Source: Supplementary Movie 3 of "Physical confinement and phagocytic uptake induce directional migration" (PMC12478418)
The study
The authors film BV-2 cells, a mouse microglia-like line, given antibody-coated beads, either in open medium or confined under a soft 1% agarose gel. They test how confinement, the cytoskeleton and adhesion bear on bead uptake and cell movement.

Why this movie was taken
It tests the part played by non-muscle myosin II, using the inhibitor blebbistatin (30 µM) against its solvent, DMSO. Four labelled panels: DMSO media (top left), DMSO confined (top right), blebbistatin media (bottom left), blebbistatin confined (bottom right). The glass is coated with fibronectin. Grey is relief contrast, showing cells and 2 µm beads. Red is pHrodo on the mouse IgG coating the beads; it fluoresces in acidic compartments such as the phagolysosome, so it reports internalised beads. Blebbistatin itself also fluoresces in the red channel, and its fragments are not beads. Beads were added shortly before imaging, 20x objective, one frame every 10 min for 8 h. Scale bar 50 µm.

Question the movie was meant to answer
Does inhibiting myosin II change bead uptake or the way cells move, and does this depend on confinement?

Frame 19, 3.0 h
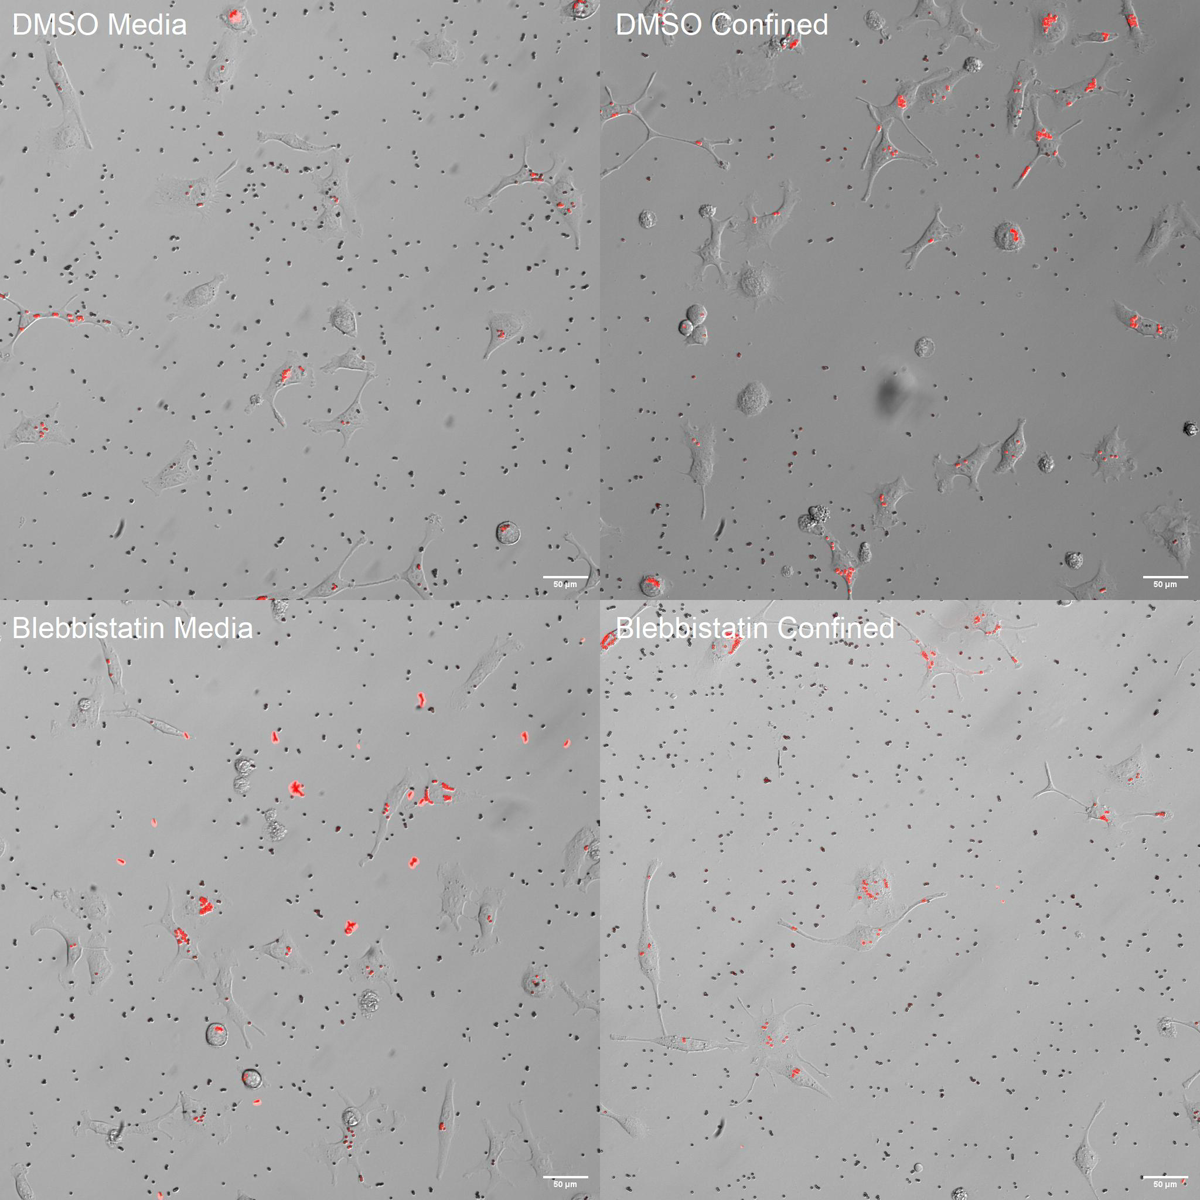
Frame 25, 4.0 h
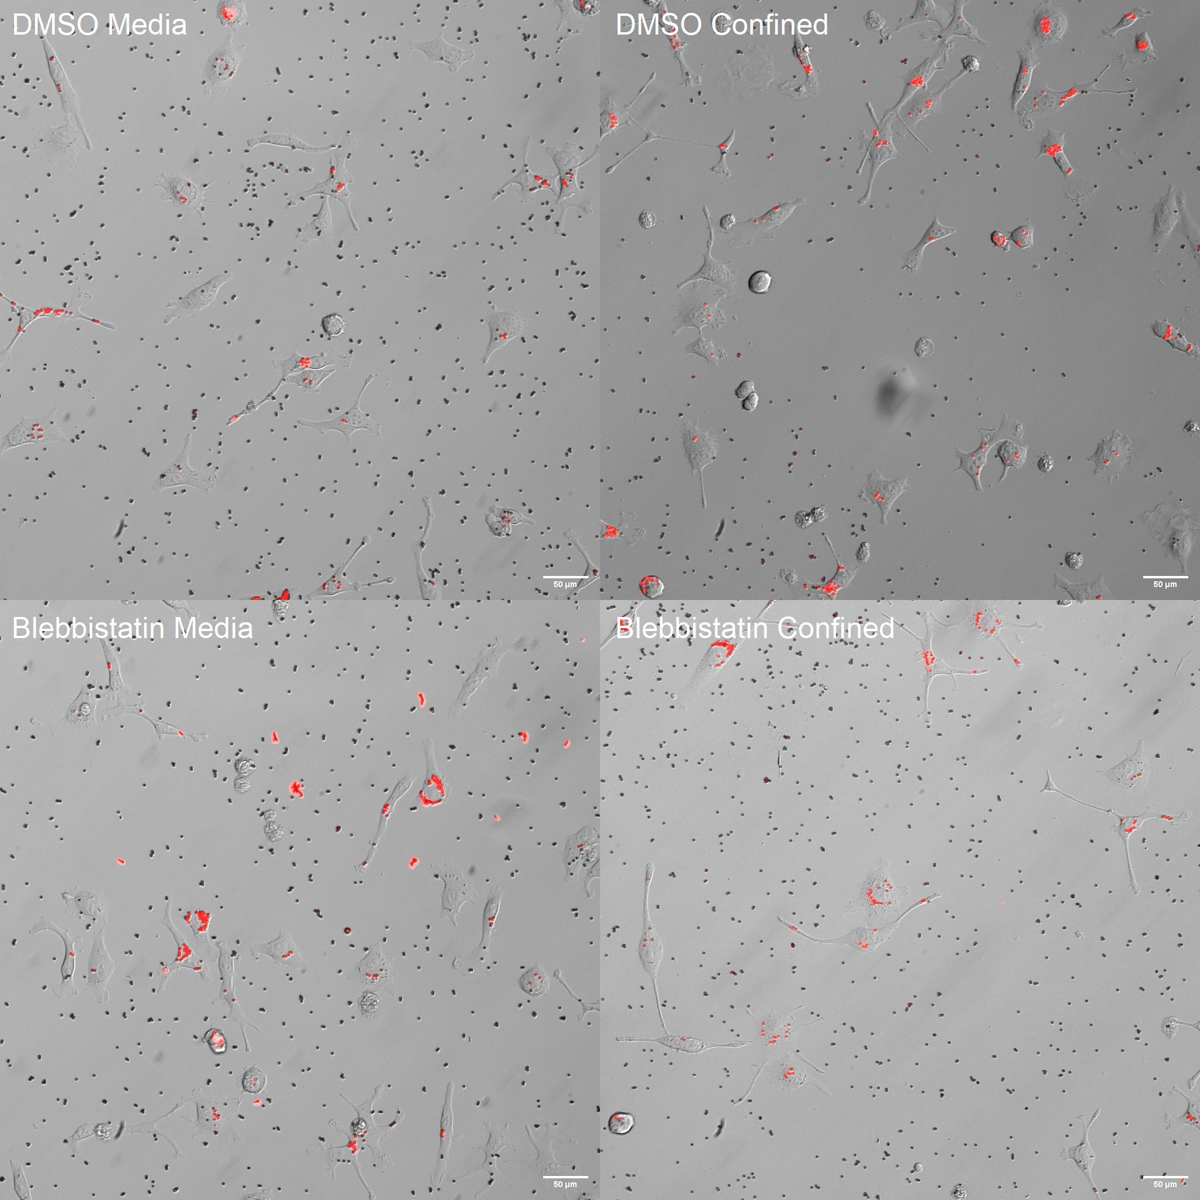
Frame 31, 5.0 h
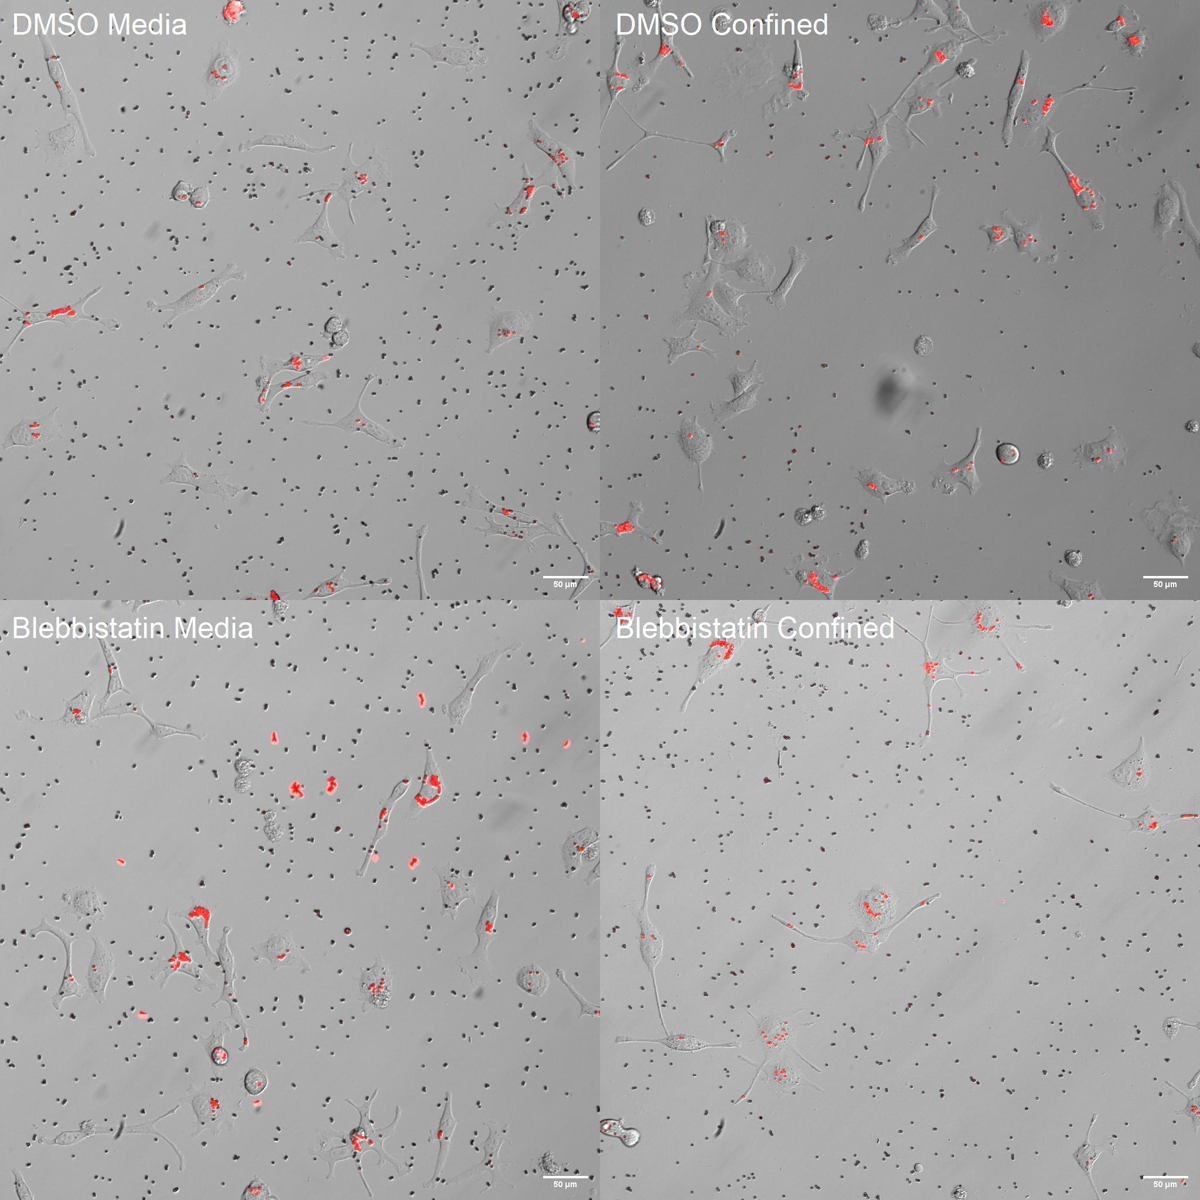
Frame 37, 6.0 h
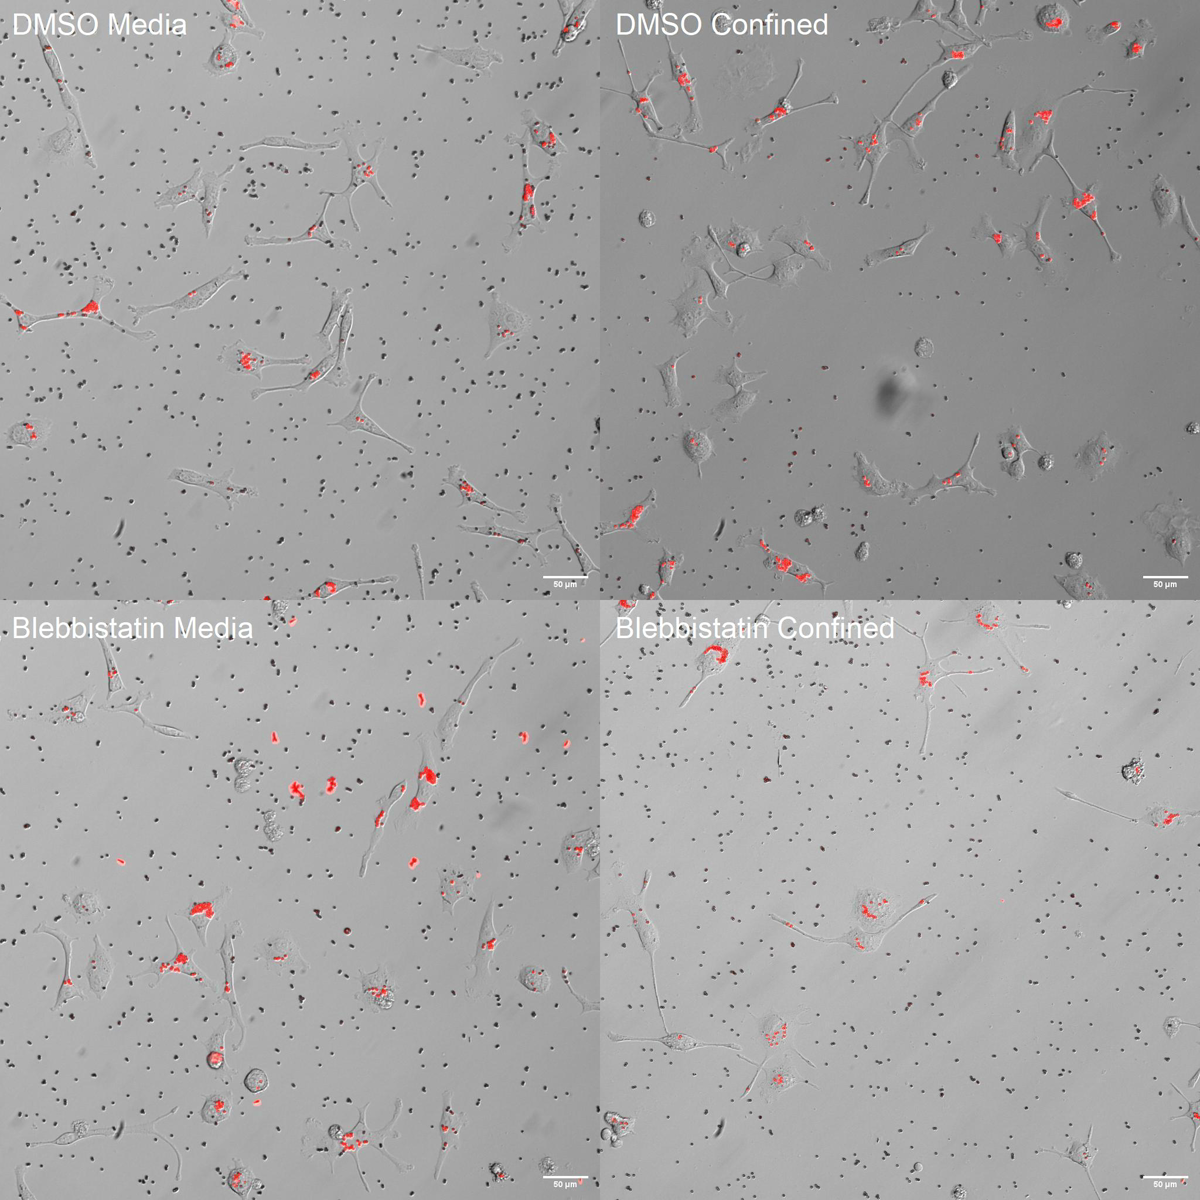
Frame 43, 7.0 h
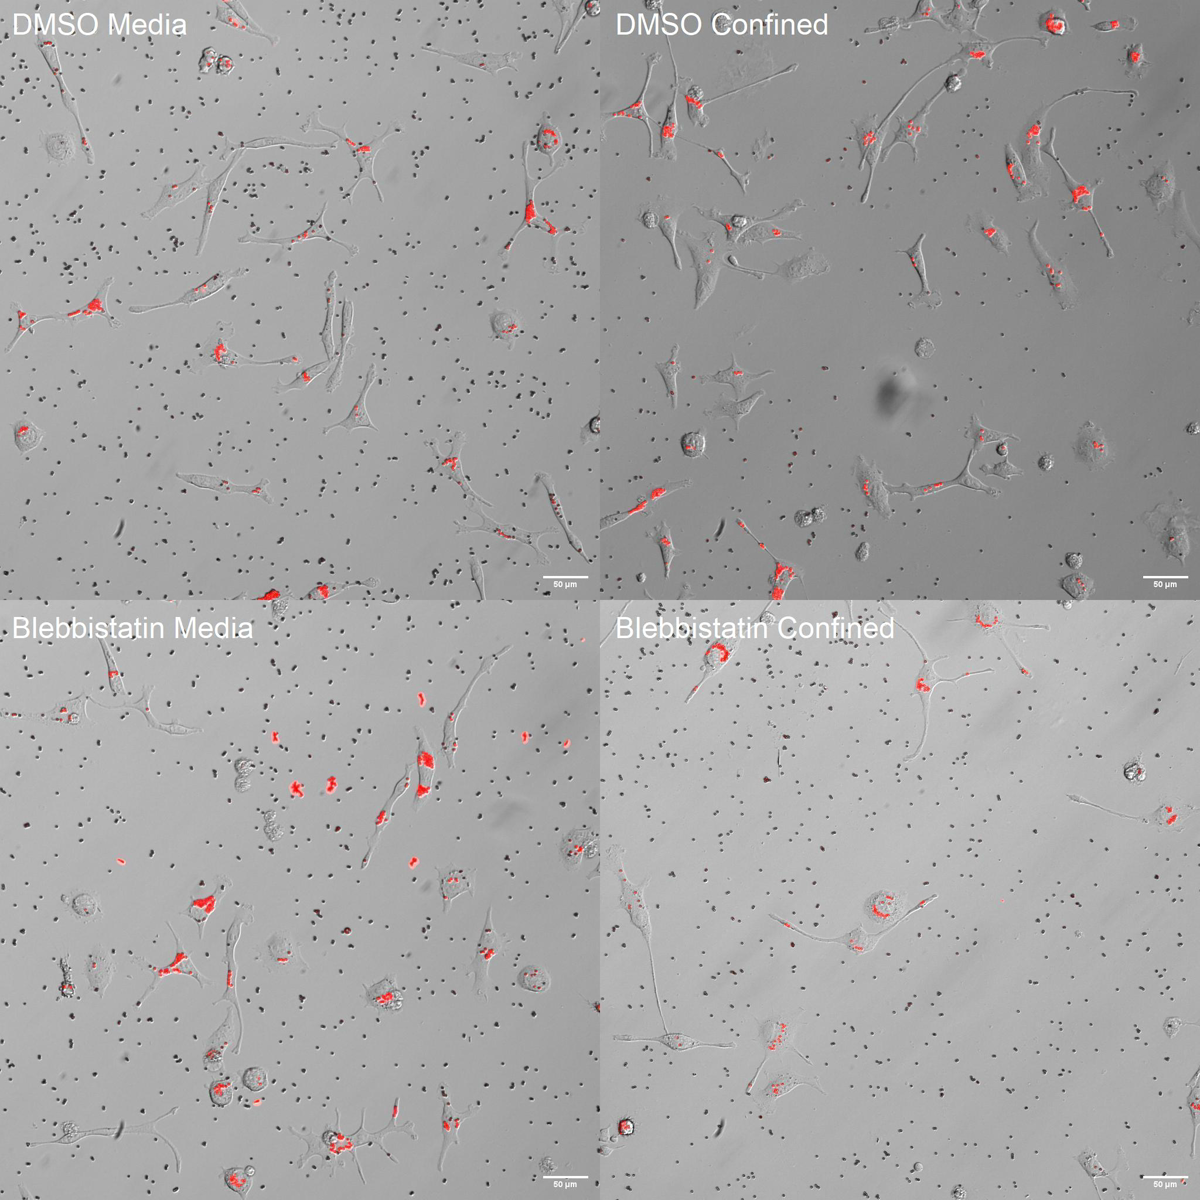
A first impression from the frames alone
Three-lobed divisions under agarose, one with apparent lobe re-fusion. Seen: two control cells that round under the gel resolve into three lobes at about 2.8 and 5.5 h. In the first, the small lobe merges back into a neighbour. In the second, two lobes flatten and one stays a small sphere. The media divisions followed gave two daughters. Known: squeezed mitosis in other cells raises multi-daughter division. Inference: even a soft 1% gel may deform the spindle of a phagocyte, but this line may also divide irregularly without confinement, and only a few divisions were followed.

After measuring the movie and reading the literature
Some gel-covered microglia-like cells divide into three
Under a soft gel, two of six followed divisions of mouse microglia-like cells in one control field gave three clear bodies instead of two, and in one of them the smallest body, marked by the bead it carried, ended up inside a sister cell; whether the gel causes this is not established.

Two of the six followed divisions in the vehicle-treated agarose field give three bodies, as the first reader said. What cannot be tested here comes first: no DNA or spindle label, no gel-stiffness series among the movies, and no blinded replicates. Cause and mechanism are therefore inferred.

In the first cell, a rounded mother with three ingested beads becomes three-cornered at 2.8 h and resolves into three smooth lobes with one bead each. Two frames after the lobes are last clearly separate, the smallest has gone and one sister holds two beads. That sister spreads very flat and its two beads later lie side by side, with no sphere over or under it. The bead shows that the small lobe's contents ended up in the sister. Failure of one of three furrows, or fusion, fits better than overlap or engulfment, in this one cell.

The second cell gives two smooth daughters and a third body that begins as a blebby cluster carrying a bead, condenses and never spreads. It may be a non-viable daughter or a nucleus-free fragment. Similar granular bodies appear beside otherwise two-way divisions in this panel, in Movie 4 and in a cilengitide-treated confined cell. Look-alikes with a rough body attached beforehand were discarded.

I looked for divisions in all six movies. About 46 vehicle divisions in medium all gave two daughters. Of 19 under agarose, three gave three bodies: the two above and a granular one in Movie 4 (p=0.022). Looser counting strengthens this (4/19, p=0.006; 5/31 versus 0/59 with other treatments, p=0.004). Stricter counting weakens it: the two reported cells alone, p=0.082; without the movie that prompted the question, 1/13 versus 0/40, p=0.25. Scoring was unblinded, incomplete in low-relief panels, and most cases share one field. Mitotic cells were no wider under gel than in medium (29.7 versus 29.1 px, p=0.34), giving no sign of the strong flattening known to disrupt spindles. A background of irregular division in this line is at least as likely as an effect of the gel.

The source paper does not report this: division appears only as a reason to stop tracking, and the figures opened plot uptake and motility. The kind of event is known. Confined HeLa cells give three to five daughters, and some re-fuse (PMC3382600). What remains new is the cell type, the soft gel and the bead as tracer.

The observation stands; the link to confinement is open. Chromatin-labelled cells and blinded daughter counts in gels of several stiffnesses would settle it.

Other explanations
1. Background irregular divisions of this line, independent of the gel: ~50-55%. For: no measurable flattening; multipolar division is common in transformed lines (established knowledge). Against: 0 of ~46 media divisions, but a 2-4% background would often give zero. A tetraploid mother gets no support: tripolar mothers 31.0 and 29.6 px, confined two-way range 27.4-32.4 px, p=0.37, n=2.
2. Third body is a nucleus-free fragment shed in blebbing: ~15% for event 1 (smooth lobe), ~50% for event 2. For: granular bodies beside otherwise two-way divisions at main frames 29-37 (x~53, y~575), Movie 4 frames 46-49 and Movie 5 cilengitide confined frames 38-41.
3. Overlying neighbour or dead cell: rejected for the two reported cells (<3%); mothers are isolated. It explains look-alikes with a rough body attached beforehand: Movie 6 FN Media frames 33-44 and Movie 5 cilengitide confined frames 32-43, and Movie 5 Water Media frame 36 on.
4. Sister engulfs the small daughter rather than fusing: ~20% for event 1. These are phagocytes, but no vacuole of that size is seen at frames 22-35.
5. Bead load blocks cleavage: <10%. Event 1 held three beads; heavily loaded cells divided in two (Movie 4 frame 22, Movie 5 frame 24).

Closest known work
Nearest, PMC3382600 (Tse, Weaver, Di Carlo 2012; opened): HeLa cells squeezed to 3 or 7 µm; under 1% of unconfined divisions gave more than two daughters, about half at 3 µm, with unequal daughters, and some daughters re-fused. Same: three daughters under vertical confinement, unequal size, re-fusion. Differs: HeLa, and stiff PDMS (130 kPa-1 MPa). What is left as new: a bead-containing microglia-like cell under 1% agarose, and a bead showing where the third body went (one cell).
PMC7063569 (opened): MCF10A under ~5 and ~30 kPa gels; partial rounding under soft gel, strong flattening under stiff gel, segregation errors. Differs: the passages read do not concern re-fusion.
Abstracts only: PMC10936824 (compression fractures spindle poles), PMC3208627 (multipolar mitosis in tetraploid human and mouse cells, p53). The two searches aimed at microglia surfaced no BV-2 or microglia report.

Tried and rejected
- Transient-contrast detector: too permissive; replaced by matching to a known mitotic cell, which recovers both reported cells and neighbouring two-way divisions. Only the top 12-16 candidates per panel were viewed, and it finds little in low-relief panels, so the census is not complete.
- Automatic lobe split and red-pixel counts failed on touching lobes; not used.
- Mother-size test: no difference (p=0.37, n=2 tripolar); the Movie 4 mother failed segmentation. Uninformative.
- Multi-lobed object in Movie 2 DMSO Media: a static, fragmented dead cell.
- Blebbistatin panels: no normal completed division among top candidates; one confined cell necks and then blebs (frames 25-37). Not usable as comparison.
- A few events were unresolved or crowded (for example Movie 5 cilengitide confined at x~572, y~476) and were left out.
- The duplicate-field check in a check gave no output; independence of fields rests on visibly different layouts.

